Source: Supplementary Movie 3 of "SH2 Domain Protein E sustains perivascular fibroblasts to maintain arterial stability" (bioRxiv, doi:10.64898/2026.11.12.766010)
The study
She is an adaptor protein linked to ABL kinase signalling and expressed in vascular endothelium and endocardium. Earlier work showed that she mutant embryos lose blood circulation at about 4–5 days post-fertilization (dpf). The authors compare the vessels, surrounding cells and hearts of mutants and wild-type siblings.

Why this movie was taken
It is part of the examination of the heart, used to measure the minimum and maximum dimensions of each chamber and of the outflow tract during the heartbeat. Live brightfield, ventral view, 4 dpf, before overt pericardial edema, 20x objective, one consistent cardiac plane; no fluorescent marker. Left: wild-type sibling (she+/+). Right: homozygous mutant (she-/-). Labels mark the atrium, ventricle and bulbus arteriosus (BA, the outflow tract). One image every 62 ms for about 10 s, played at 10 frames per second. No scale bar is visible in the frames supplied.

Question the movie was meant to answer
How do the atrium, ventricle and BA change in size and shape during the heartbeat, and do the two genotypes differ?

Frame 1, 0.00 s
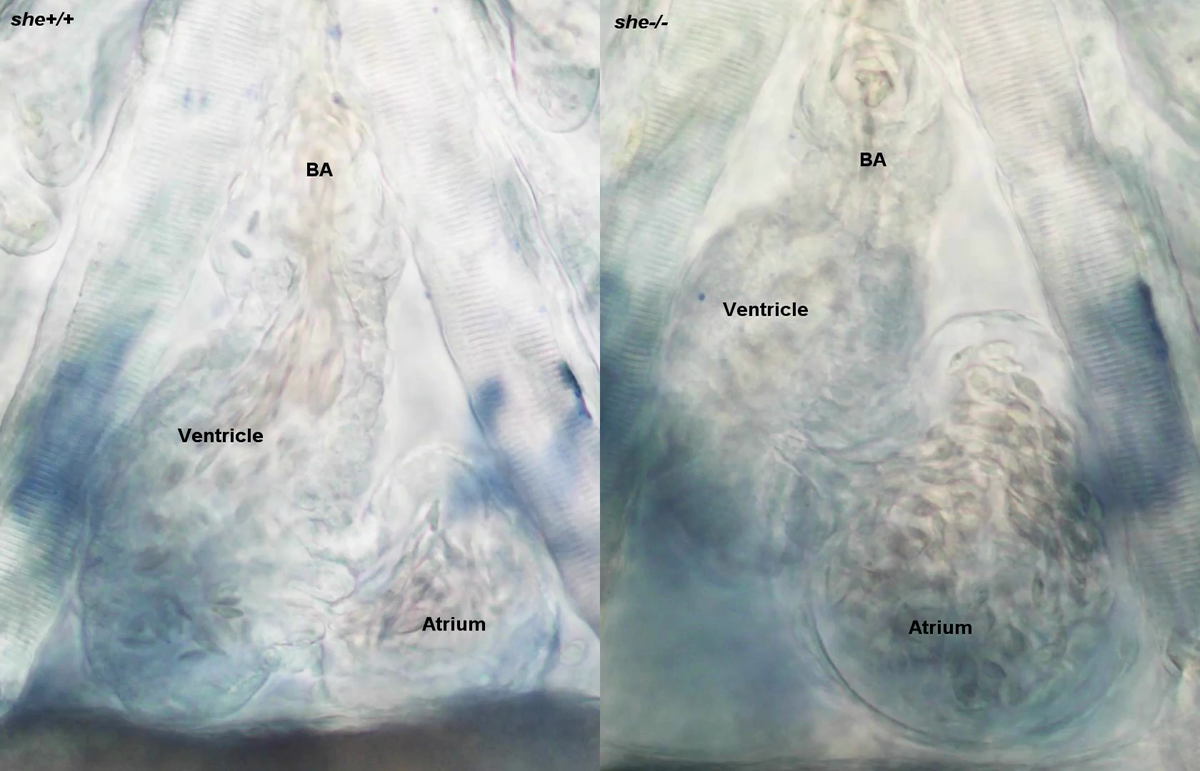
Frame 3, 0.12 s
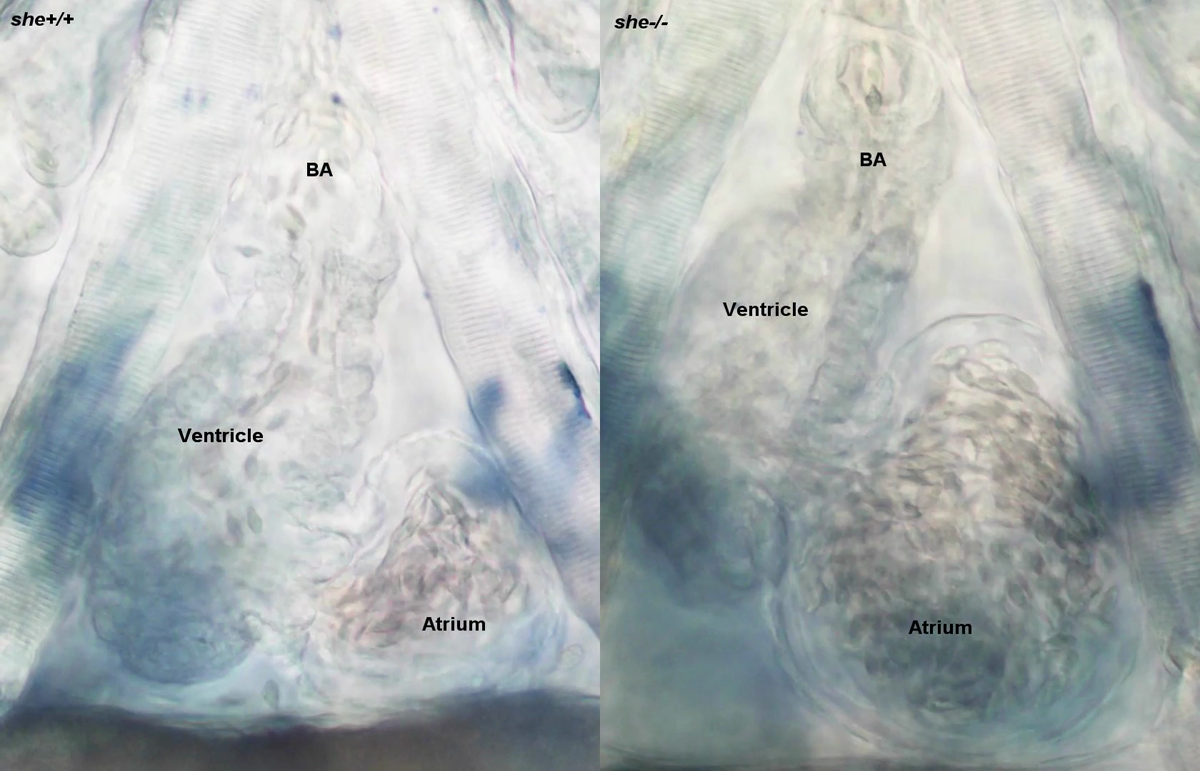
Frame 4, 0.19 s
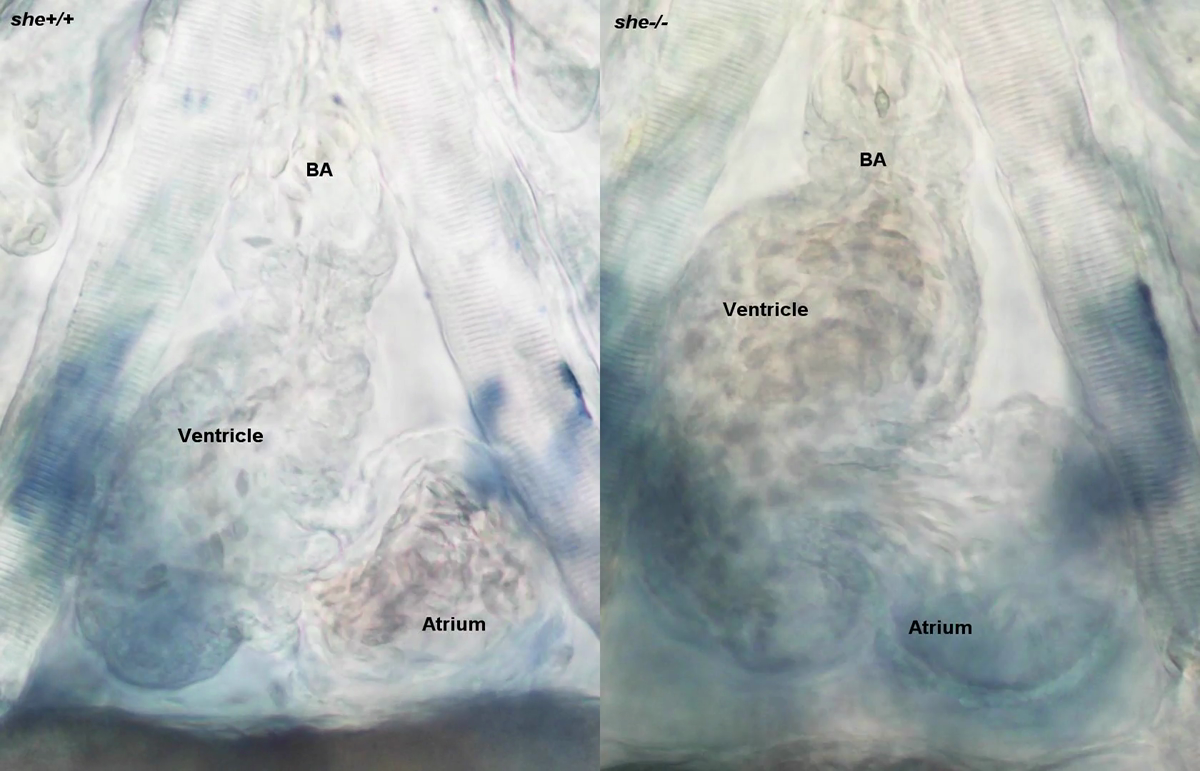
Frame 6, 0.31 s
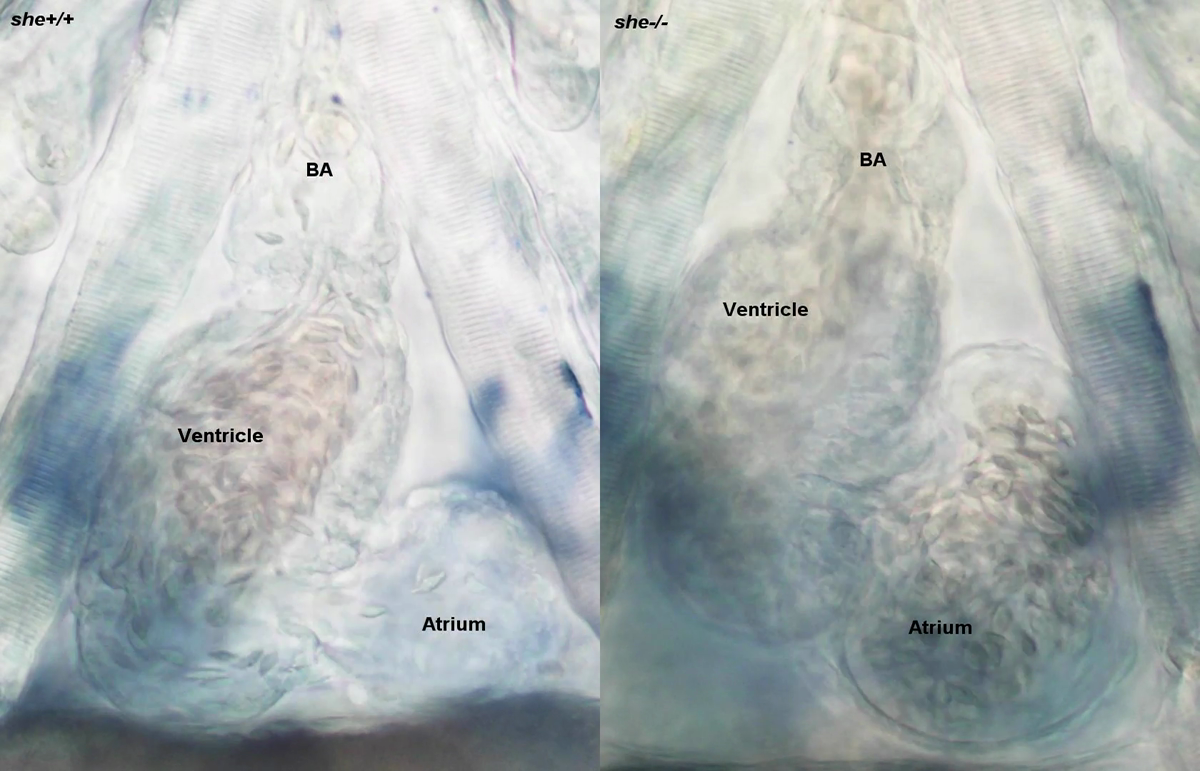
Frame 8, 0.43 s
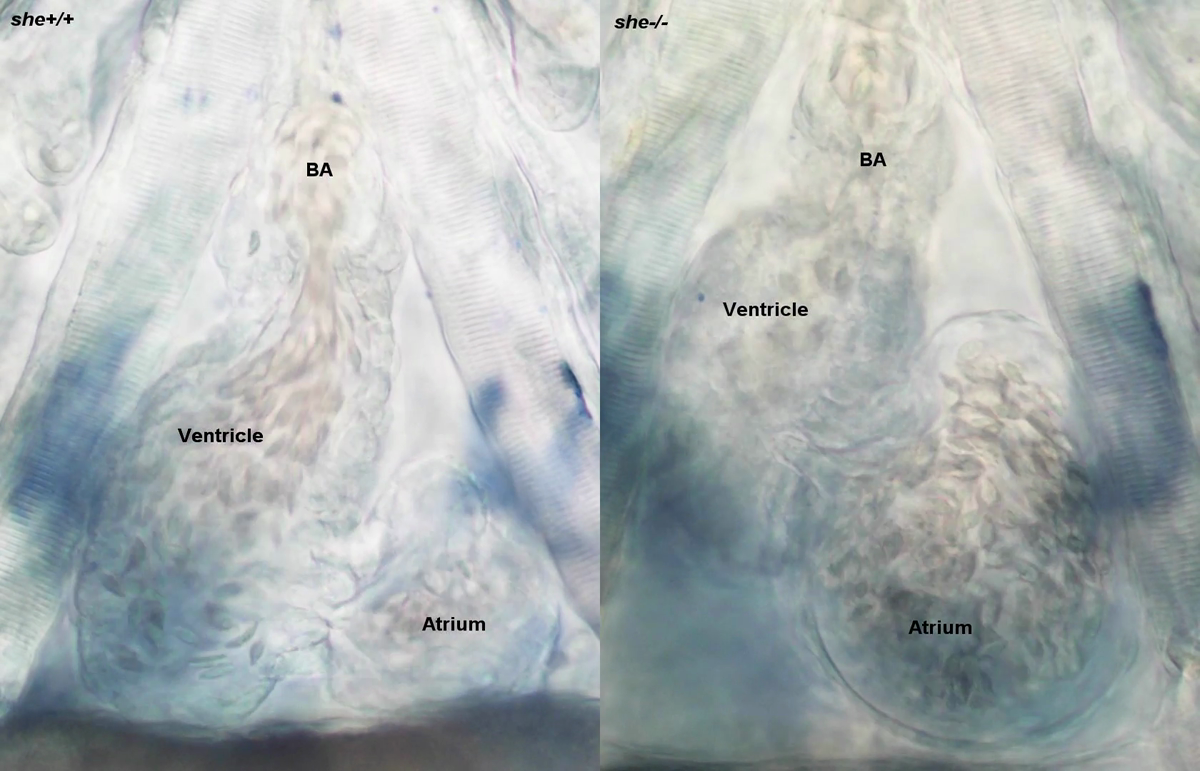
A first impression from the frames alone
An oversized mutant atrium still empties almost completely on every beat. Seen: the full mutant atrium covers roughly twice the area of its sibling's (earlier notes) and is densely packed, yet is nearly clear at frames 4, 24, 51, 64, 84, 98 and 144. The kymograph shows regular clearing throughout the recording. Inference: the enlargement looks like a volume or pressure load on a chamber that still contracts well, rather than a failing atrium. It also creates a balance problem: a larger atrial stroke at a slightly faster rate should give high forward output, but earlier work reports circulation loss at 4–5 dpf. Either output is still high at this stage, or part of the stroke moves back and forth through a valve or the venous inlet. One animal per genotype and possible orientation differences limit this.

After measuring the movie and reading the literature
Enlarged mutant atrium still squeezes out its blood
In the one filmed zebrafish embryo lacking the gene she, the enlarged receiving chamber of the heart (atrium) clears nearly all visible blood cells from its centre on at least 22 of 24 beats, much as in the one normal sibling; the paper already plots the bigger chamber, its larger excursion and the backward leak.

Two tests the interpretation needs are missing. No volume, pressure or aortic flow was measured, and backflow at the atrioventricular (AV) valve could not be tested here: in Movie 4 wall motion swamps the mutant's flow estimate. One overall measurement also went against the claim. Across the whole atrial outline, blood-covered area falls less in the mutant than in its sibling, 72% against 84% at the middle threshold, and lower in every setting tried.

The first reader saw a mutant atrium about twice as large as its sibling's that still clears at each beat. In this one pair the size difference is real. Muscle striations show that the panels share a scale within about 5%, and the full atrium covers 1.7 to 1.9 times the sibling's area. All seven named frames are nearly clear. The whole-outline figure probably suffers because a fixed outline takes in neighbouring tissue as the atrium shrinks. Two windows inside the lumen, away from the ventricle, keep 8% and 6% of the blood-colour signal at the trough, against 7% in a wild-type window. The signal falls below a quarter on 22 of 24 and 24 of 24 mutant beats and on 22 of 22 wild-type beats, though one mutant beat keeps 41%. The ventricle fills as the atrium clears, so this is ejection and not loss of focus. The centre of the mutant atrium therefore empties about as well as normal; slightly poorer emptying elsewhere is possible.

In both animals the posterior, venous part refills first and the AV border last. Most early refill looks venous, but a brief backward jet cannot be excluded at 62 ms per image.

The interpretation is partly supported. A large excursion argues against a weak atrium, and the paper plots larger atrial distensibility and diastolic area in 23 mutants against 14 siblings. The cause of the enlargement is untested. The supposed paradox, a large atrial stroke beside failing circulation, mostly dissolves: area in one plane is not stroke volume, circulation slows over 4 to 6 dpf, and the authors score AV backflow in most of 18 mutants. Valve markers look normal. Their text already names dilation, loading and valve mechanics, and leaves the order of events open.

The finding is real but already in the source paper, whose Fig. 8 uses stills of this movie. The pair is more extreme than the group means read by eye (about 1.3 times). Raised afterload is already known to increase retrograde flow in zebrafish and, in severe cases, to alter chamber proportions. Only a clearance readout and a refill order, in one embryo each, are left as new. The useful next test is chamber and aortic flow volume in the same embryo from 3 to 5 dpf.

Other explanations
1. Orientation or focus contributes to the size difference (about 20%; under 10% as the whole cause). For: one embryo each, ventricle placed differently, and the pair exceeds the group means (about 8,000 versus 10,500 square microns read by eye, about 1.3 times). Against: matched scale, significant group data.
2. The atrium moves out of focus rather than emptying (under 5%). Against: wall contours shrink with clearing; ventricular half-fill coincides with atrial half-emptying, phase 0.38 for both.
3. Mildly incomplete emptying in the mutant (about 25%). For: whole-outline area in every setting, and 5 of 24 beats in one interior window. Against: mean interior residuals of 6-8% versus 7%.
4. High forward output through the wide aorta before collapse (about 15%). No flow was measured, so untested.
5. Back-and-forth through the venous inlet (about 15%). For: re-entry begins at the venous/lateral side soon after emptying. Against: wild type has the same order. Untested directly.
6. A weakly contracting, failing atrium (about 7%). Against: group excursion is larger.
These are not mutually exclusive.

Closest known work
Nearest: the source preprint 10.64898/2026.11.12.766010 (opened): same movie and atrium, dilation, larger excursion, AV backflow. Left as new: only a blood-clearance readout and refill order in one embryo per genotype.
PMC10798624 (opened by keyword): she mutants have an enlarged aorta at 1-2 dpf, edema and slowed or absent circulation at 4-6 dpf; no atrial measurements in the passages read.
PMC8779957 (opened by keyword): vasopressin-raised afterload gives about threefold retrograde flow fraction, and severely affected hearts a lower ventricle-to-atrium area ratio; different cause and stage (40-56 hpf).
PMC10730018 (opened by keyword): ybx1 mutants show AV backflow at 5 dpf by particle velocimetry; not about atrial dilation.
PMC6970547 (abstract only): mouse endothelial endoglin loss, high-output heart failure.
PMC2773122 (abstract only): reversing AV flow is normal before valves form.

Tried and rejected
AV backflow in Movie 4 by kymograph and optical flow: wild-type canal flow is toward the ventricle in 13 of 14 phase bins and opposite in one fast bin that may be aliasing; the mutant signal is dominated by wall motion (the ventricle interior gives a similar waveform). Inconclusive.
Much earlier mutant refill: suggested by phase maps, but the onset is similar against each ventricle (86 versus 102 ms after half-fill). The half-refill is somewhat earlier (131 versus 173 ms; as cycle fraction 0.32 versus 0.39) and the low-blood period shorter (82 versus 115 ms; 0.20 versus 0.26 of the cycle) in the mutant; one embryo each, not built on.
Missed troughs as the reason for the lower whole-outline emptying: rejected.
Duplicate frames: none. Different panel magnification: excluded beyond about 5%.
Texture as a ventricular blood signal: unreliable, dominant at twice the heart rate in the mutant.

